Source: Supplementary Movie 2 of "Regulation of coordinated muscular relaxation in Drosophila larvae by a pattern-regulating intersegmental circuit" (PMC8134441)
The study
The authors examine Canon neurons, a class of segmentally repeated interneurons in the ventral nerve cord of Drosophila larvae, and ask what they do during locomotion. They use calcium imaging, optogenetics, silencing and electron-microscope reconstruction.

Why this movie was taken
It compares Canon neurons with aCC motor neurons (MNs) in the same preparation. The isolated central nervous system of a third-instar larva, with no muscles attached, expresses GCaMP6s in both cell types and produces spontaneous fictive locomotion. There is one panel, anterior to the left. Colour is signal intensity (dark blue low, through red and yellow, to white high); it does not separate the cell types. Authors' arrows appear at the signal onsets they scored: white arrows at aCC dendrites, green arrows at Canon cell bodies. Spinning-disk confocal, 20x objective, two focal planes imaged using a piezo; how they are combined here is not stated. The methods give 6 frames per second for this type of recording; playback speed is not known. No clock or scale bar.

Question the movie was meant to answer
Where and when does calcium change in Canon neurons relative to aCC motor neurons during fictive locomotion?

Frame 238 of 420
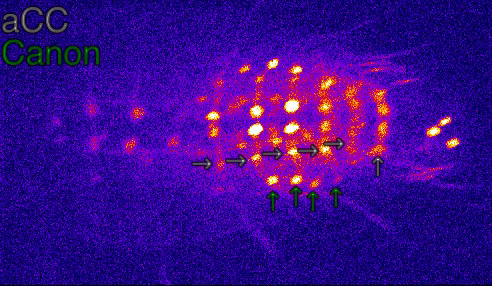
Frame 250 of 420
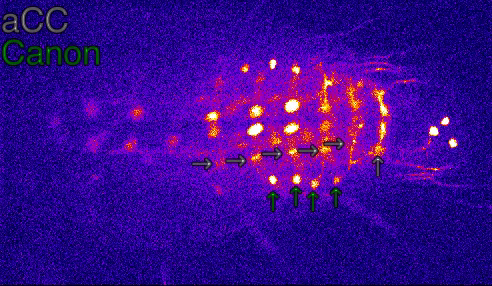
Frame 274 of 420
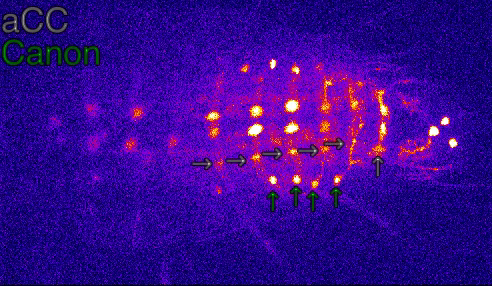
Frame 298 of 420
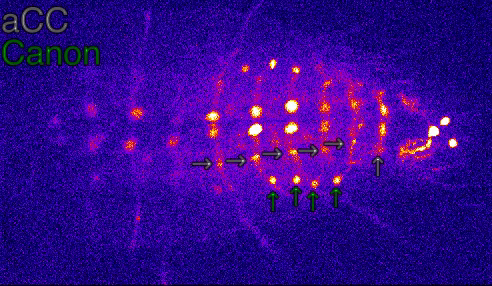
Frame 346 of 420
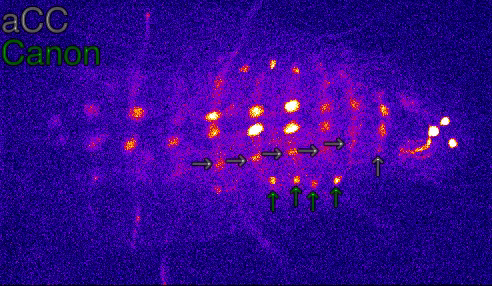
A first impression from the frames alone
A drop below resting calcium may follow the motor wave from head to tail. First-segment dendrites look weaker at about 250-274 than before the wave and return by about 298-341. Sixth-segment dendrites, clearly visible at rest, are nearly absent on the scored side and weaker on the other at about 341-412, and fourth-segment dendrites also end weaker. Near the end the far anterior nerve and the tail cells look much as they did before the wave, so overall focus loss does not easily explain the missing sixth-segment signal. This could be active inhibition, or reduced premotor drive, travelling behind the burst and exposing tonic resting activity in aCC. Since other work links Canon neurons to muscle relaxation, they are a candidate source, but this movie does not test that.

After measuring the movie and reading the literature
Tail motor neurons end a wave dimmer
In a single recorded wave in a fly larva's isolated nervous system, the motor neuron branches of one segment near the tail (A6) ended, on both sides, at about half their earlier resting calcium signal, while most other segments returned close to where they started.

The motor neurons of a fly larva fire in a wave along the nerve cord, and each segment must then fall silent so its muscles can relax. The first reader proposed a drop below resting calcium that follows a backward wave from head to tail. What could not be tested comes first: there is one wave, no red reference, no voltage record, and no other movie with aCC. So the cause, and any role for Canon, is open.

Of 12 dendrite regions (six segments, two sides), 2 of 12 end at about half their pre-wave level: both sides of A6, at 0.53 and 0.47, more than 11 pre-wave standard deviations down after a flat pre-wave period. Letting the region move does not recover the signal, and frame shifts are small. This part of the observation is sound as a fluorescence change.

The travelling pattern is not shown. A5 falls on one side only; A4 falls slightly on one side and rises on the other; A2 and A3 return to rest. The A1 dip is only about 2.2 and 1.4 standard deviations once blurred images are removed. One caveat runs the other way: Canon cells carry the same sensor and remain bright at A3-A5, so a dip there could be masked.

One thoracic segment adds something the first reader did not list. All five regions measured there dim during the wave, the nerve by about half, after only a small rise, and recover as the wave ends. This fits inhibition or withdrawn drive from the network better than an after-effect of the cells' own firing, though such after-potentials are reported for these cells. It is one segment and one event, and its identity as aCC is inferred from the driver line.

The main rival is that A6 was in a raised state before the wave, so the end level is true rest. The paper's A5 trace shows bumps between waves, and posterior bursts are well described. The flat pre-wave signal excludes a decaying tail but not a plateau.

The paper predicts inhibition outlasting motor activity but I found no plot or statement of this drop. Its baseline is a forward-looking minimum, which cannot display one. Related work reports that silencing GABA neurons raises tonic motor activity. I therefore file it as a plausible new case of expected inhibition, of moderate interest.

Deciding test: raw aCC fluorescence for the paper's 26 waves against a fixed pre-wave baseline and a red reference, then with Canon silenced.

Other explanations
1. The pre-wave A6 level was itself a posterior event or raised state, and the end level is true rest (about 32%). For: Fig. 1c shows A5 aCC bumps between waves; posterior bursts are known. Against: flat on both sides for 2.3 s, so a simple decaying tail is excluded; a plateau is not.

2. Local focus or tilt, movement, bleaching (about 10%). For: no reference channel, two focal planes, several blurred images, and the A6 cell bodies also fall slightly. Against: shifts 0.6 px or less; A2 and A3 hold; tail cells hold, though these are near display saturation and weak evidence.

3. Intrinsic after-hyperpolarisation, e.g. sodium pump (about 7%). For: long AHPs are reported for larval motor neurons. Against: one thoracic segment dims after little burst, and A2/A3 do not dip, with the masking caveat. Not tested.

4. Display scaling or arrows (about 1%). Frame medians are constant, and the unmarked side shows the A6 drop too.

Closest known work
Nearest: PMC8134441 (source, opened). Same: predicts inhibition outlasting the motor burst behind a backward wave. New here: a measured bilateral A6 dendritic signal below its pre-wave level, in one wave.

PMC12088524 (opened): isolated CNS; anterior and posterior bursts; GABA silencing raises tonic motor activity; model with detectors that inhibit end segments. Same: suppression at the ends. Differs: no aCC level below rest in the passages read.

PMC4637366 (opened): fictive waves including aCC; 'variable baselines'. No dip in the passages read.

PMC4559423 (opened): late-phase inhibitory GVLI with aCC imaging. No dip in the passages read.

PMC6572865 (opened): Ifb neurons driving inhibitory premotor neurons. No dip in the passages read.

PMC10239822 (opened): sodium-pump AHP in a larval motor neuron model; an intrinsic alternative.

PMC10409504 (opened): synchronous activity between waves; a different phenomenon.

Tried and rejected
ROI slip at A6: rejected by the +/-6 px local-contrast test. Whole-frame drift or brightness change: rejected. General bleaching: A2/A3 hold. Decaying earlier event in A6: pre-wave slopes +0.28 and -0.14 per image, no decline. A dip in every segment: rejected as not seen, with the Canon masking caveat. A1 as strong support: dropped, near noise once blurred images are removed. On the tissue-wide ratio grid, low points at y 144-150, x 266-338 lie on arrows and are artefacts; A6 points at y 66-96 are on the unmarked side. Movie 1 and 5 Canon traces were too crude, and the wrong cell type, to be used as a control.

